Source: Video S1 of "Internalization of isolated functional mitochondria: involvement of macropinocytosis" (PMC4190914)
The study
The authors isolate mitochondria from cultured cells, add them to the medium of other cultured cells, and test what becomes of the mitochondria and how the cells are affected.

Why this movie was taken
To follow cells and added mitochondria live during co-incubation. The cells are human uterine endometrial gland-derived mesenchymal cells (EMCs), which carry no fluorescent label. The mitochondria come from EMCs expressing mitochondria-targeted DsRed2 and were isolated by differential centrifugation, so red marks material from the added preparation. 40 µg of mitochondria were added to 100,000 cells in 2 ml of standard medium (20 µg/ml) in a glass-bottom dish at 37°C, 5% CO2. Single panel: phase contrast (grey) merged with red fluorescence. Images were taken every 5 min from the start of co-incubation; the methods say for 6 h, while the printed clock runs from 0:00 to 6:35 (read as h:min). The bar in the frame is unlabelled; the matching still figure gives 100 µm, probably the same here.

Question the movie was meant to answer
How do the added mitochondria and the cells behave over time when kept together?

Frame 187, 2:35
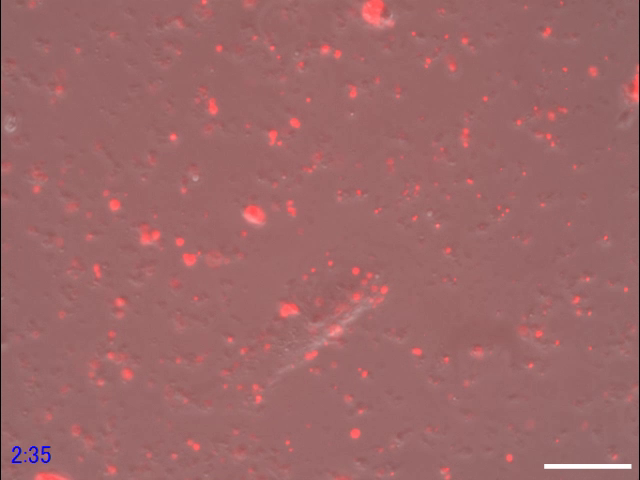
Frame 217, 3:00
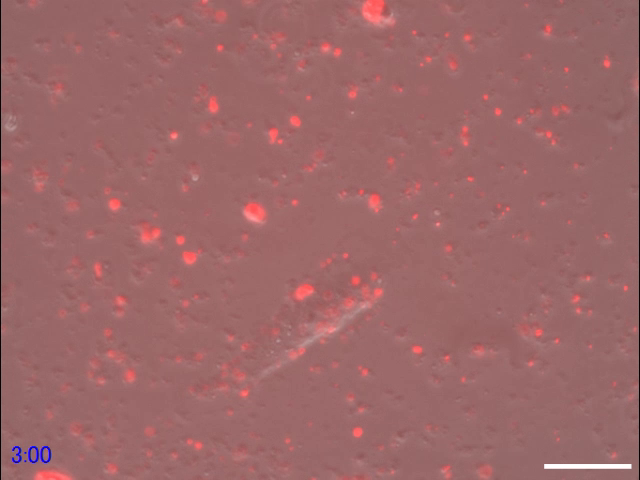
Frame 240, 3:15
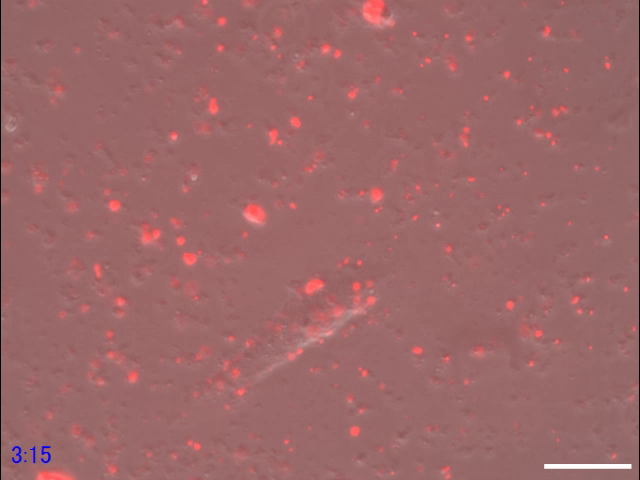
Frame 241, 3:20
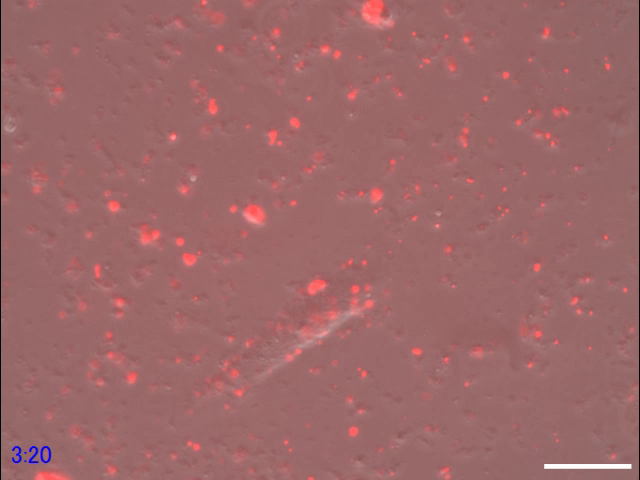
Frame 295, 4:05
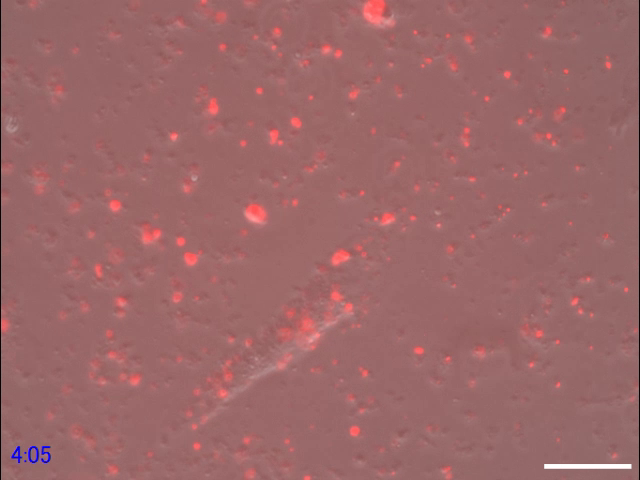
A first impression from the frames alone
Label circulates around the cell, up one side, partly around the upper tip and down the other. Seen: from about 2:15 the clump and small bodies on its margin travel toward the upper tip. Over the same period, labelled bodies on the opposite flank travel toward the lower end, while dish-fixed bodies barely move. As displayed, the circulation is clockwise. Known: rearward actin flow carries surface-bound particles, and isolated fibroblasts can organise actin chirally. Inference: simple rearward flow from one front should not run in opposite directions on two sides. A rotating cortex, a whole cell turning under torque, or two competing protrusions might explain it. Added mitochondria would then act as accidental tracers of a cortical pattern the experiment was not designed to see.

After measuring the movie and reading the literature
Two sides of one cell move oppositely
In the one cell filmed, added mitochondria on one side moved towards one end while most on the other side moved the opposite way, until the cell became a spindle and everything moved in one direction.

What cannot be tested comes first: the cause, the handedness and whether this is common. There is one movie, one whole cell, no actin label, and no way to tell whether a body lies on or inside the cell.

What is seen is firm for that cell. It starts round and ends as a long spindle. Between 2:15 and 3:20, 13 of 13 moving tracks on the upper-left side went to the upper end, while 15 of 18 on the lower-right side went to the lower end, with little net motion along the axis. Five off-cell boxes were still. Changing the assumed axis made no difference, and phase windows with little red moved the same way (30 up and 2 down on one side, 30 down and 7 up on the other). The grey texture of the cell therefore takes part, not only the label.

Several measurements weaken the word 'circulates'. From 2:15 to 2:50 only 5 of 10 lower-right bodies moved down; from 3:10 to 4:15 the counts fell to 8 of 11 and 12 of 17. The two flanks and the two ends all fit a clockwise loop only at about 2:50-3:25. No tracked body went up one side and down the other, and the large clump stopped near the upper end. By about 4:15 the opposition was gone.

The first reader's refutation test was run. After removing translation and turning, opposed motion remains among moving bodies (-0.51 to -0.56/h), but is weak if slow bodies are kept (-0.22 to -0.27/h, p 0.01-0.03). Turning is thus part of the motion, not all of it.

I favour polarity remodelling: one edge advances to a new front while the other flank draws back (about 60%, inferred). A brief chiral swirl is the main rival (about 25%), since confined fibroblasts swirl before their actin becomes linear and isolated Caco-2 cells circulate cytoplasm and attached beads, the nearest known case.

The paper describes engulfment and gathering near the nucleus. Its Fig. 4 arrows two mitochondria on another cell moving clockwise as displayed between 2 and 2.5 h, unremarked and dependent on the arrows being right. Figs 3 and 7 show no motion. A useful test is actin imaging with inert beads in many freshly spreading cells.

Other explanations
1. Transient chiral swirl of cortex and cytoplasm before the spindle (about 25%). For: loop at 2:50-3:25; vorticity about 0.48 rad/h, 27 degrees/h, in the 2:15-3:20 fit; phase texture moves with the label; fibroblasts on islands swirl before linear actin; beads circulate on isolated Caco-2 cells. Against: one cell, elongated; lower-right side 5/10 at 2:15-2:50; loop brief; shear outlasts it; no body completes the turn; handedness unknown.
2. Rigid turning as sole cause (about 8%). For: bright flank turns from about 44 to 31-34 degrees above horizontal between 2:10 and 3:10, and subtracting this weakens the gradient. Against: gradient remains after subtraction; the angle holds at 34-35 degrees to 3:55 while flow stays opposed; rigid model leaves 62% of squared velocity, affine 39%.
3. Simple rearward flow from one front (about 5%): fits the lower-right flank only.
4. Artefact such as drift, medium flow or repeated frames (about 2%): off-cell bodies are still.

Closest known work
Nearest, PMC12387757 (opened by passages): isolated Caco-2 cells, nucleus rotates clockwise from above at about 50 degrees/h, cytoplasm circulates the same way, dorsal 2 µm beads rotate too. Same: outside particles as tracers in an isolated cell, rate of similar order. Differs: round non-migrating epithelial cells, over 8 h. Left as new: a brief opposed flow in one unpatterned, elongating human endometrial mesenchymal cell, traced by added mitochondria.
PMC6432717 (opened by passages): fibroblasts on islands go circular, radial, counter-clockwise swirl, linear. Same: swirl before linear alignment. Differs: confined, actin label.
PMC5299216 (opened by passages): beads on 3T3 lamellipodia move rearward at 46.6 nm/s (about 2.8 µm/min). Same: surface transport. Differs: one direction, faster.
PMC5634993 (opened by passages): isolated mitochondria enter HOS cells by macropinocytosis. Differs: no circulation in the passages read.
PMC4269833 (title and opening only): counter-rotating cortical flow in the C. elegans zygote.

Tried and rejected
Drift, medium flow, frame repetition: rejected. Rigid rotation alone: accounts for part only. Choice of axis: no effect. Red linking error or label-only motion: rejected by phase windows with little red, though unlabelled debris stuck to the cell could contribute. One body circling from side to side: none found. Speed threshold: it inflates the gradient, and without it the effect after removing turning is weak (p 0.01-0.03). Flank angle comes from the largest bright component and is noisy. Handedness: not decided, as the mirror state of the display is unknown.

